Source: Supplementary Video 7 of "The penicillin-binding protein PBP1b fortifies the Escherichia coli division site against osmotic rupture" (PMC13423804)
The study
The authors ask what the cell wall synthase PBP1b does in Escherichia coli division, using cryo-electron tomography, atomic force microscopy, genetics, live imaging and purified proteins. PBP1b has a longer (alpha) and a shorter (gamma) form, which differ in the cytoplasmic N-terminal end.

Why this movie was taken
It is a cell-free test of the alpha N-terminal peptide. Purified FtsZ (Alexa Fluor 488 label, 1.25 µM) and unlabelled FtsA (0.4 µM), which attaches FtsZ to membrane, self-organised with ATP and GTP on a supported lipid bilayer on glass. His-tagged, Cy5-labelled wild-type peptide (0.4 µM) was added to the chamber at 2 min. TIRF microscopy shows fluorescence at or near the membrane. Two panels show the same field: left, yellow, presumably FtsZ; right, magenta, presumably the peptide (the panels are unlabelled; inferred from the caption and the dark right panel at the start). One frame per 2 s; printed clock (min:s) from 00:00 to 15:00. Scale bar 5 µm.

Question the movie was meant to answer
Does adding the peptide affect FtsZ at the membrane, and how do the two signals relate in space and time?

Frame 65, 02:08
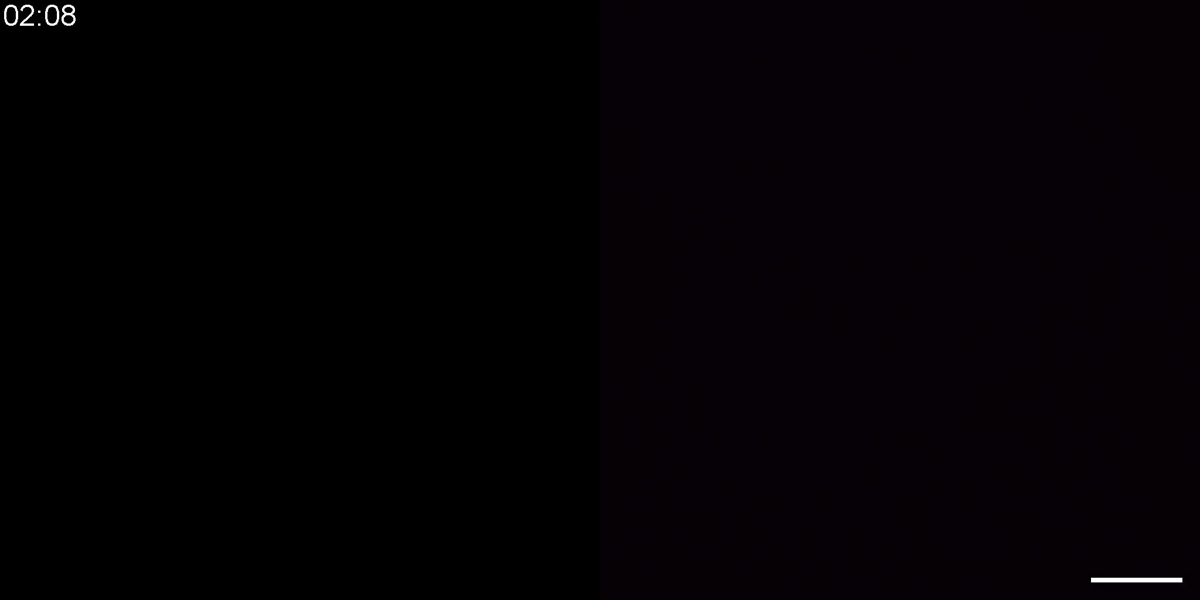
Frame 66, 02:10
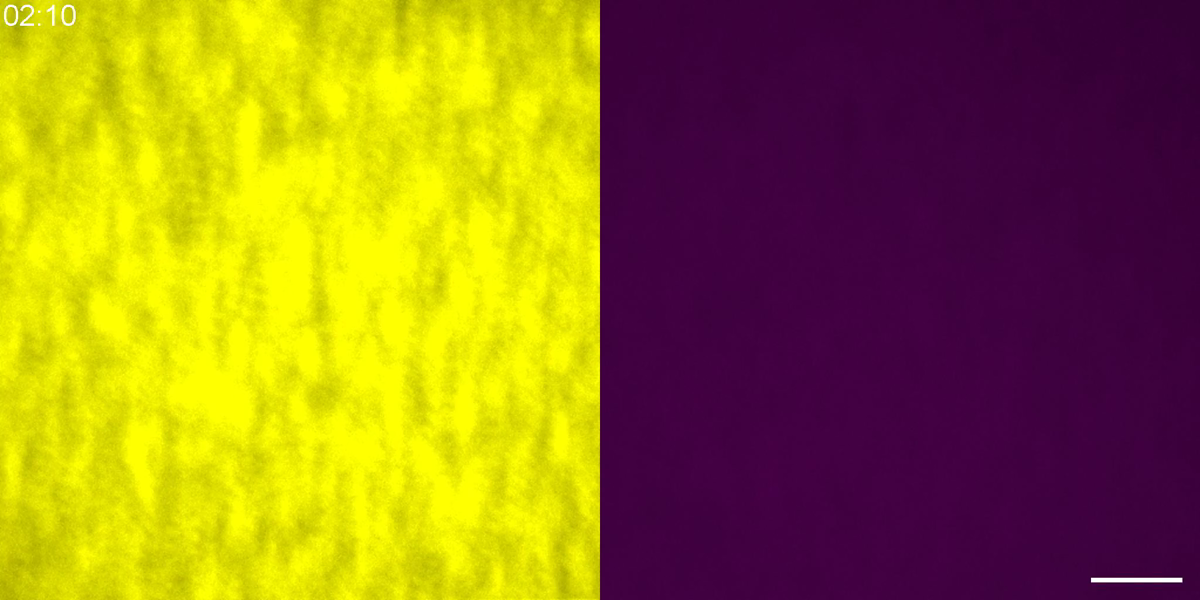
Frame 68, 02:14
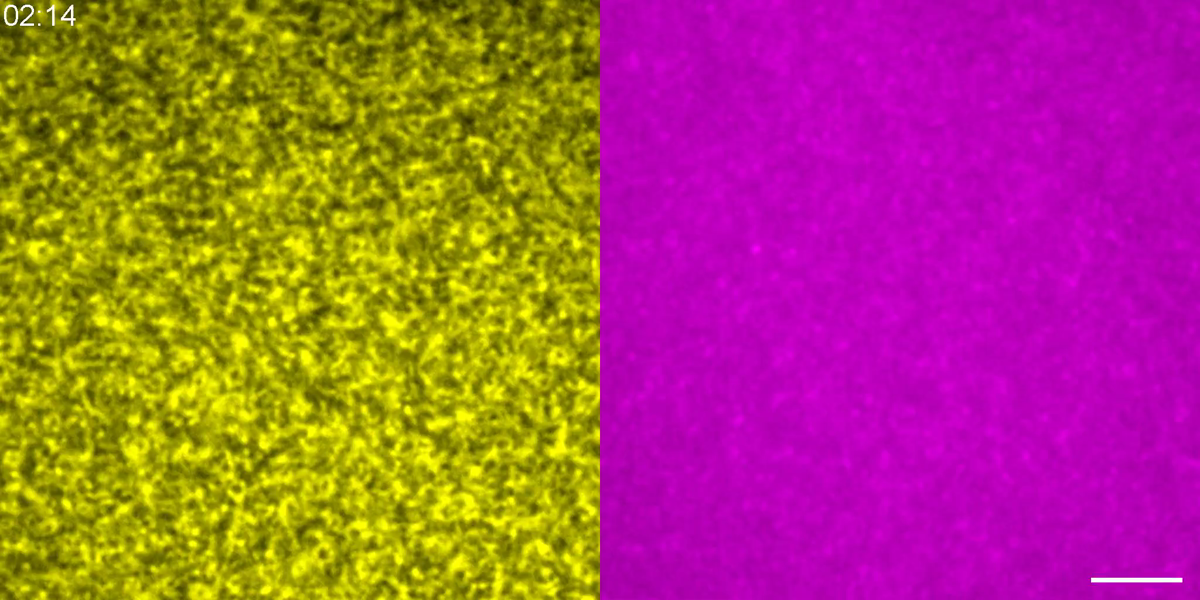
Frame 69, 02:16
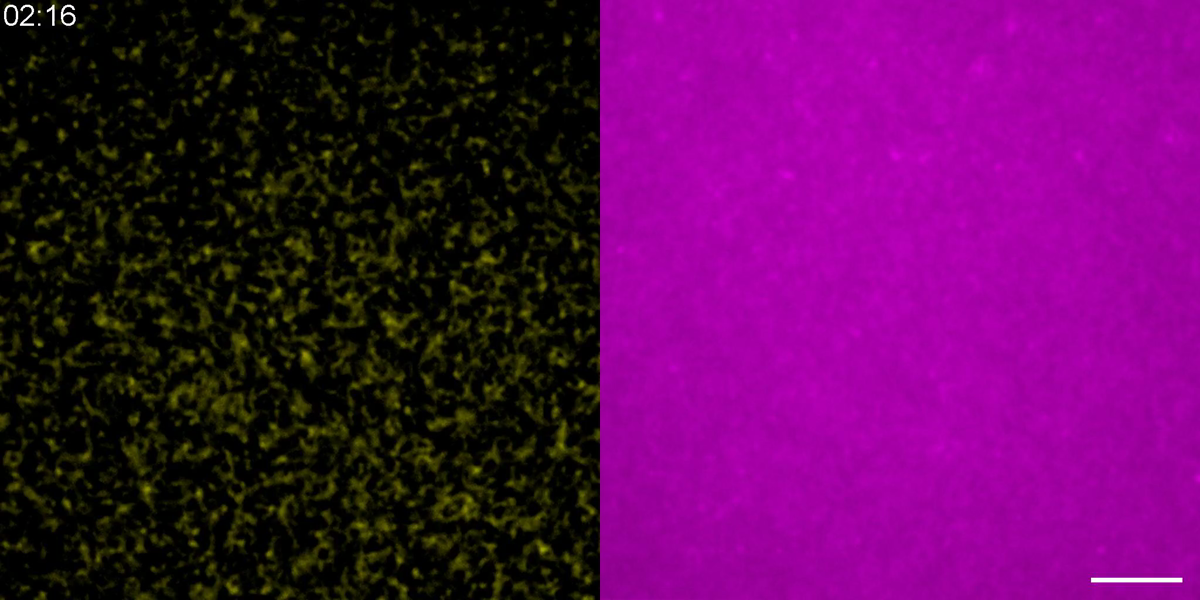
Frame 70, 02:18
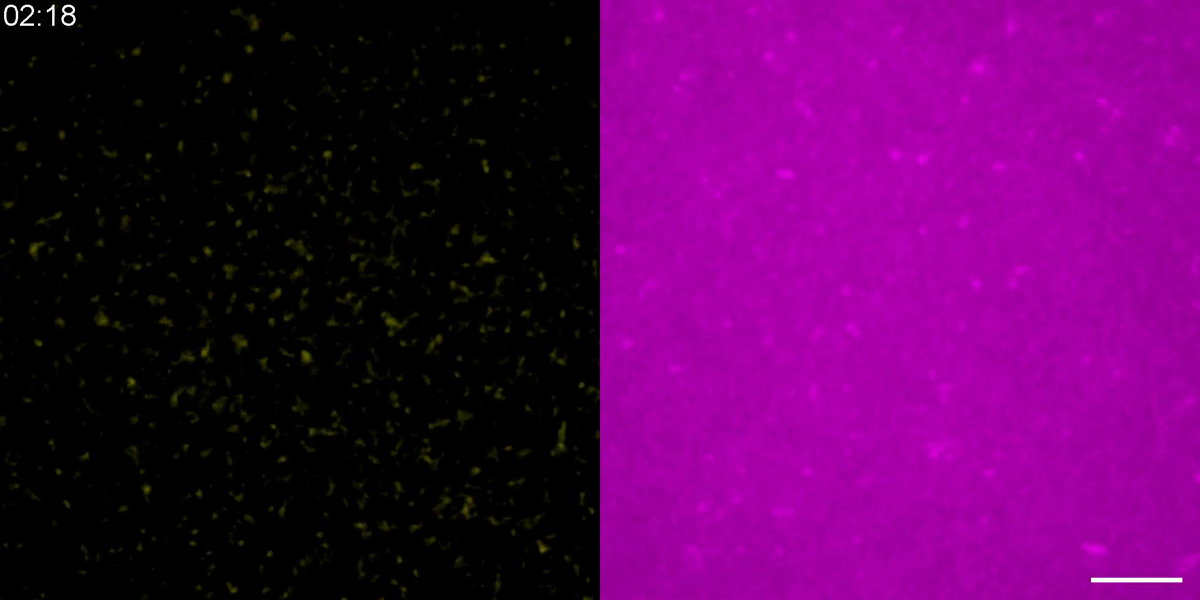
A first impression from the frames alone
The peptide keeps a print of the FtsZ mesh after FtsZ is no longer visible, then loses it. Frames: the fine peptide grain repeats the 02:14 mesh while FtsZ fragments and goes black, stays near full strength to about 02:34-02:38, and has mostly faded by 02:56. Inference: the peptide may sit on FtsA left behind in the pattern of the filaments, which would then spread or leave the bilayer, or on FtsZ too dim to display. If it is FtsA, the peptide would be breaking the FtsZ-FtsA link while still bound to the anchor, and the fading would report how long FtsA keeps filament order without FtsZ. Energy transfer to Cy5 cannot alone explain the dark FtsZ, because FtsZ does not return when the peptide print fades.

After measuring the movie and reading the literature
Peptide briefly copies the FtsZ filament mesh
In the one wild-type movie, the added peptide faintly lights up along the FtsZ filament mesh for under a minute and then mostly fades; FtsZ seems to vanish first largely because the display cuts dim signal to black, and the paper's own plot from this same spot suggests that FtsZ and peptide still matched at that time.

The test that would settle this, unclipped FtsZ beside labelled FtsA, cannot be run on the available files. What can be measured is the following.

When the PBP1b alpha peptide reaches the bilayer it settles faintly on the FtsZ mesh. At 02:32 the peptide matches the 02:14 FtsZ image in 72 of 72 tiles, against 0 of 72 mismatched tiles. The pattern is only 1-2% of the peptide signal. It peaks at 02:32-02:34 and has lost about 60% of its contrast by 02:54. The single R6E control movie shows no such print while its FtsZ stays bright, which argues against bleed-through.

That the print remains when FtsZ is no longer displayed is true. That FtsZ has gone is not shown. Black pixels rise from none to 42% and then 85% in two frames, while a censored fit leaves about two thirds and then roughly half of the mesh contrast. Extended Data Fig. 7a is a crop of this recording. On its line, my first three values resemble the published ones, and on that clock the published FtsZ-peptide correlation peaks, near 0.93, at frame 77, when the print is strongest and the movie's FtsZ panel is wholly black. The simplest reading is the paper's: brief co-localisation, then loss of FtsZ.

Several results weaken this. At frames 70-72 my same-frame values are lower than the published ones, as clipping would cause. A fixed FtsZ image tracks the published curve almost as well, so I rely on the caption for time-matching. The published curve nears zero by 44-50 s, yet the print still passes in 66 of 72 tiles at 02:54 and 49 of 72 at 03:58. Part of that residue may be fixed texture. FtsZ itself was slow before addition, so persistence alone proves no memory.

The left-behind FtsA idea is also more plausible than I first judged. Wild-type FtsA is reported to stay 19-35 s on such membranes and to be almost immobile at the higher concentration, close to the print's lifetime. Peptide contrast rises about 1.6-fold between 02:22 and 02:34 in 72 of 72 tiles, as if vacated FtsA were being filled. FtsA is unlabelled, so the cause is untested.

The count is one wild-type movie, one control and one published line. The co-localisation is in the paper; only the contrast rise and weak residue are additional, and both are small.

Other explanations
1. The peptide marks FtsA left in filament order after FtsZ goes: about 0.22. For: PMC9098913 reports single wild-type FtsA staying 19 s at 0.1 µM and 35 s at 0.8 µM, almost immobile at 0.8 µM, which would allow a print of this lifetime; peptide contrast rises in 72/72 tiles between frames 72 and 78 while FtsZ appears to fall; a weak residue lasts to 03:58. Against: plotted PCC about 0.93 at frame 77; wild-type FtsA is the poorer of two variants at copying FtsZ patterns. It overlaps with the best reading, since peptide may sit on FtsA while some FtsZ remains.
2. Bleed-through of FtsZ into the Cy5 channel: about 0.04. Against: Video 8 r at most 0.13; print grows as FtsZ wanes. Display gains differ between movies.
3. Fixed bilayer texture or deposits as the main print: about 0.06. Against: at frame 77 the best-aligned match is 0.74 to frame-68 FtsZ but 0.38 to frame 1; for the late residue (frame 105) it is 0.38 and 0.23, so texture may supply part of it.
4. Energy transfer or quenching as the cause of dark FtsZ: about 0.03; the movie's FtsZ stays black as the print fades and Fig. 5d shows lasting loss.
Refocusing may add to the rise but should not lift the coarsest band so much.

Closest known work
PMC13423804 (source paper, passages and figures opened): same recording, same transient co-localisation and time course. Left as new: only the measured 1.6-1.8-fold rise in peptide mesh contrast and the weak late residue, both unexplained.
PMC9098913 (passages opened): nearest other paper; His-tagged FtsN cytoplasmic peptide overlaps FtsZ-FtsA filaments on NTA bilayers, and wild-type FtsA is long-lived and slow on the membrane. Differs: FtsN peptide was on the membrane first and made the FtsZ network more persistent, not dissociated.
PMC7613929 (passages opened): FtsN peptide drives FtsA double filaments; no FtsZ-free print in the passages read.
PMC5508204, PMC9262947: abstracts only.

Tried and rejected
Timing FtsZ loss from the display: rejected, clipped. Censored fit past frame 70: beyond validated clipping, frame 74 unusable. Fixed against time-matched reference for the published curve: not separable. Single-line PCC for print lifetime: unrelated lines span -0.55 to 0.54, so 72 tiles were used. My first draft used the 90 ms FtsZ-tail contact against an FtsA footprint; withdrawn, because the relevant values are FtsA's own residence and diffusion, and I raised that rival. Matching Fig. 5c to this movie: no secure match. Other movies do not show this assay and were not opened.

